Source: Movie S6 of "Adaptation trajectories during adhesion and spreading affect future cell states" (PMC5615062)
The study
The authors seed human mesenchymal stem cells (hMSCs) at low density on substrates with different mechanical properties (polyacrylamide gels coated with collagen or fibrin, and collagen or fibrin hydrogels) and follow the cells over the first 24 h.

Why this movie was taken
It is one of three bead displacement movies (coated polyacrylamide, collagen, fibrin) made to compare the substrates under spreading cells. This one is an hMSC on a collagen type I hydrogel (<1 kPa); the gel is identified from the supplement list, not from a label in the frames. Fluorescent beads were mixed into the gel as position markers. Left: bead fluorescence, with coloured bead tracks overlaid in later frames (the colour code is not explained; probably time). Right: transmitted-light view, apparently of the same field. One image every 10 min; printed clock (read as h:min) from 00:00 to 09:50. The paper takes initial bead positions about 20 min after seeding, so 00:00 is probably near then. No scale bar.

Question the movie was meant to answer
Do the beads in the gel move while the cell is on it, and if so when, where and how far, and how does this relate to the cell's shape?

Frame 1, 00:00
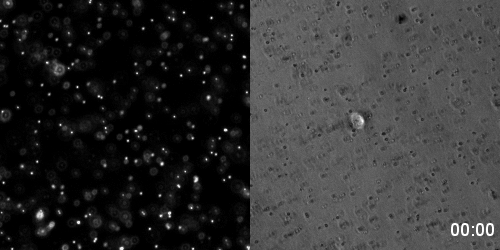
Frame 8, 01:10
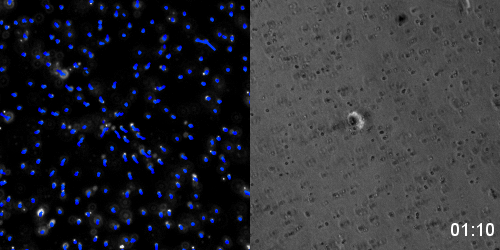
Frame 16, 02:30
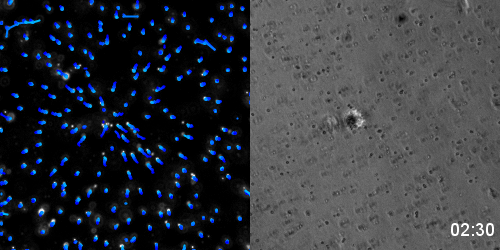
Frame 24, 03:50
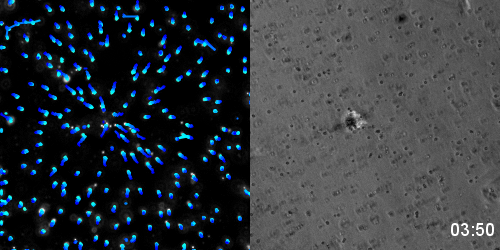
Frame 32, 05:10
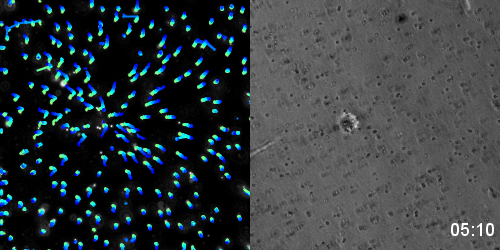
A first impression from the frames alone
A rounded cell pulls the gel so far out that the displacement falls too slowly for a simple elastic surface. Frames: bead tracks converge on a compact cell from about 00:30-00:40. By eye, displacement drops by less than half between two and five cell diameters, with no resolved protrusion. Established knowledge: a small contractile source on a uniform linear elastic half-space should fall roughly as distance squared, to about a sixth over this range; fibrous gels with stiffening and buckling fibrils carry strain farther. Inference: the round cell may already engage a tensed fibril network, or the source may be larger than the visible cell because of unresolved fine extensions. Settling or swelling of the gel around the cell is another possibility. That large traction can precede spreading matters for any reading of spread area as a measure of contractility.

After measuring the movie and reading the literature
Round stem cell pulls collagen gel surprisingly far
In one movie of one cell, a stem cell on collagen that still looks round draws the gel in from five cell widths away, and the pull roughly halves between two and five cell widths instead of falling to about a sixth.

What cannot be tested comes first: bead depth, inert beads, cell-free collagen, myosin inhibition and live actin are all missing, and there is one collagen bead movie with one cell. The cause is therefore inferred.

What is seen is clear. A stem cell on collagen, still compact with only short edge lobes, draws the gel towards itself. In the overlay-free panel, 95 of 102 in-focus beads move inward at 00:30 and 101 of 102 at 02:30. Convergence exceeds a shuffled null at 00:10, although the authors' track tips resolve it only from 00:30. Between two and five cell widths the displacement roughly halves: ratio 0.56 [0.48-0.95] at 02:30, from 9 near and 29 far beads. A cell-sized source near the surface of a linear half-space gives about 0.16-0.21. The first reader's 'less than half' is within error but not established. The overall exponent is 0.64-0.77, and the authors' tips agree at 01:10 and 02:30. Polyacrylamide shows nothing. On fibrin a similar decay appears late, around a cell that has begun to protrude, so the round-cell case has not been repeated.

A small near-surface linear source is rejected (cost 118 against 50), and beads scattered over depths up to 20 px do not rescue it (ratio 0.18-0.36). But several results go against a simple story. Beyond 45 px the exponent steepens to about 1.2. If all in-focus beads lay about one cell width deep, a linear gel would fit nearly as well (56), and a broader source slightly better (48). The cell-sized version of that model predicts too little motion beyond 100 px (1.6 px against 2.3 px, 33 beads) and too little next to the cell (only 4 beads). I had argued that the shape stays constant as the pull grows; a paired test gives a change in exponent of -0.11 [-0.21 to 0.03], so the movie does not choose between buckling and stiffening. Unseen extensions or a stiffened halo round the cell, which the supplement reports at 3 h, could also widen the source.

The source paper already states that round cells on collagen deform the gel before protruding, at about 30 min, and over long distances, and maps it in Fig 3b. Stem cells on fibrin were shown in 2009 to move beads five cell lengths away, and network models reproduce such reach. What remains is a decay measurement for the round phase in one cell: real, modest, and in need of confocal bead depth and controls.

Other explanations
1. Linear gel with in-focus beads all about one cell width deep (about 15-20%). Cost 56 at 18 px depth against 50; a 39 px ring at 15 px depth fits slightly better than the power law (48). Against: at 02:30 depth 18 predicts 3.4 px at 14-25 px (observed 6.3, but only 4 beads) and 1.6 px beyond 100 px (observed 2.3, 33 beads); depth 15 predicts 8.3 at 25-35 px (observed 5.4, 2 beads) and 1.4 beyond 100 px. The far-field misfit is the stronger point. Not excluded without z.
2. Source larger than the visible cell, through thin extensions or a stiffened halo (about 10%; may coexist). Extensions would have to reach some 50 px. None are seen, and Fig 1a shows compact actin-stained cells on collagen to 3 h (representative fixed cells), but the authors keep this reservation.
3. Sheet-like or partly detached surface layer, r^-1 (about 10%): cost 58 against 50; far slope 1.2 is compatible.
4. Drift, focus, magnification or gel-wide shrinkage (<5%): drift fitted; r^-2 plus uniform contraction 68; fitted centre within about 3 px of the cell; nothing on polyacrylamide. No cell-free collagen field exists to exclude it fully.
5. Cell weight (<1%): about a piconewton on a gel of hundreds of Pa (estimate, untested here).
6. Tracking artefact (<2%): overlay and overlay-free readouts correlate 0.66-0.90.

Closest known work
Nearest opened paper: PMC2711623 (Winer 2009). hMSCs and fibroblasts on fibrin displace beads up to five cell lengths (hMSCs to 450 um), plotted against distance and attributed to nonlinear elasticity. Same: hMSC on top of a fibrous gel, long reach. Differs: drug release of spread cells, fibrin, no time course of the round phase. Left as new: only the measured decay during the round phase on collagen, in one cell.
PMC5331102 (network model, opened): fibres weak in compression carry displacement four to five cell diameters, beyond a plotted elastic continuum. Theory.
PMC3382645 (abstract only): single smooth muscle cells displace collagen fibres to at least 300 um in 8-12 h.
PMC6478854 (abstract only): fibroblast deformation fields in collagen act over several hundred micrometres.
Notbohm 2015 (fibrin microbuckling), cited in PMC5331102, was not found; an exponent near 0.5 there is my memory, a lead only.
PMC5615062 (source, opened): see above.

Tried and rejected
Frame-1-to-k correlation lost the most strained areas. Grid tracking smoothed the near field and gave n 0.52-0.55. The first bead tracking ignored the -2,+3 px panel offset and was redone. Blurred beads (unknown depth) were kept out of the main fit: at 02:30 n 0.50, ratio 0.97. Overlay fits from 05:50 on are unreliable as tracks merge. Withdrawn after checking: the claim that the shape is constant while amplitude rises, as evidence for buckling over stiffening (paired change -0.11 [-0.21 to 0.03]); and the weight put on beads close to the cell (only 6 within 35 px). Searches for Notbohm 2015 and an inert contracting-particle control found neither.

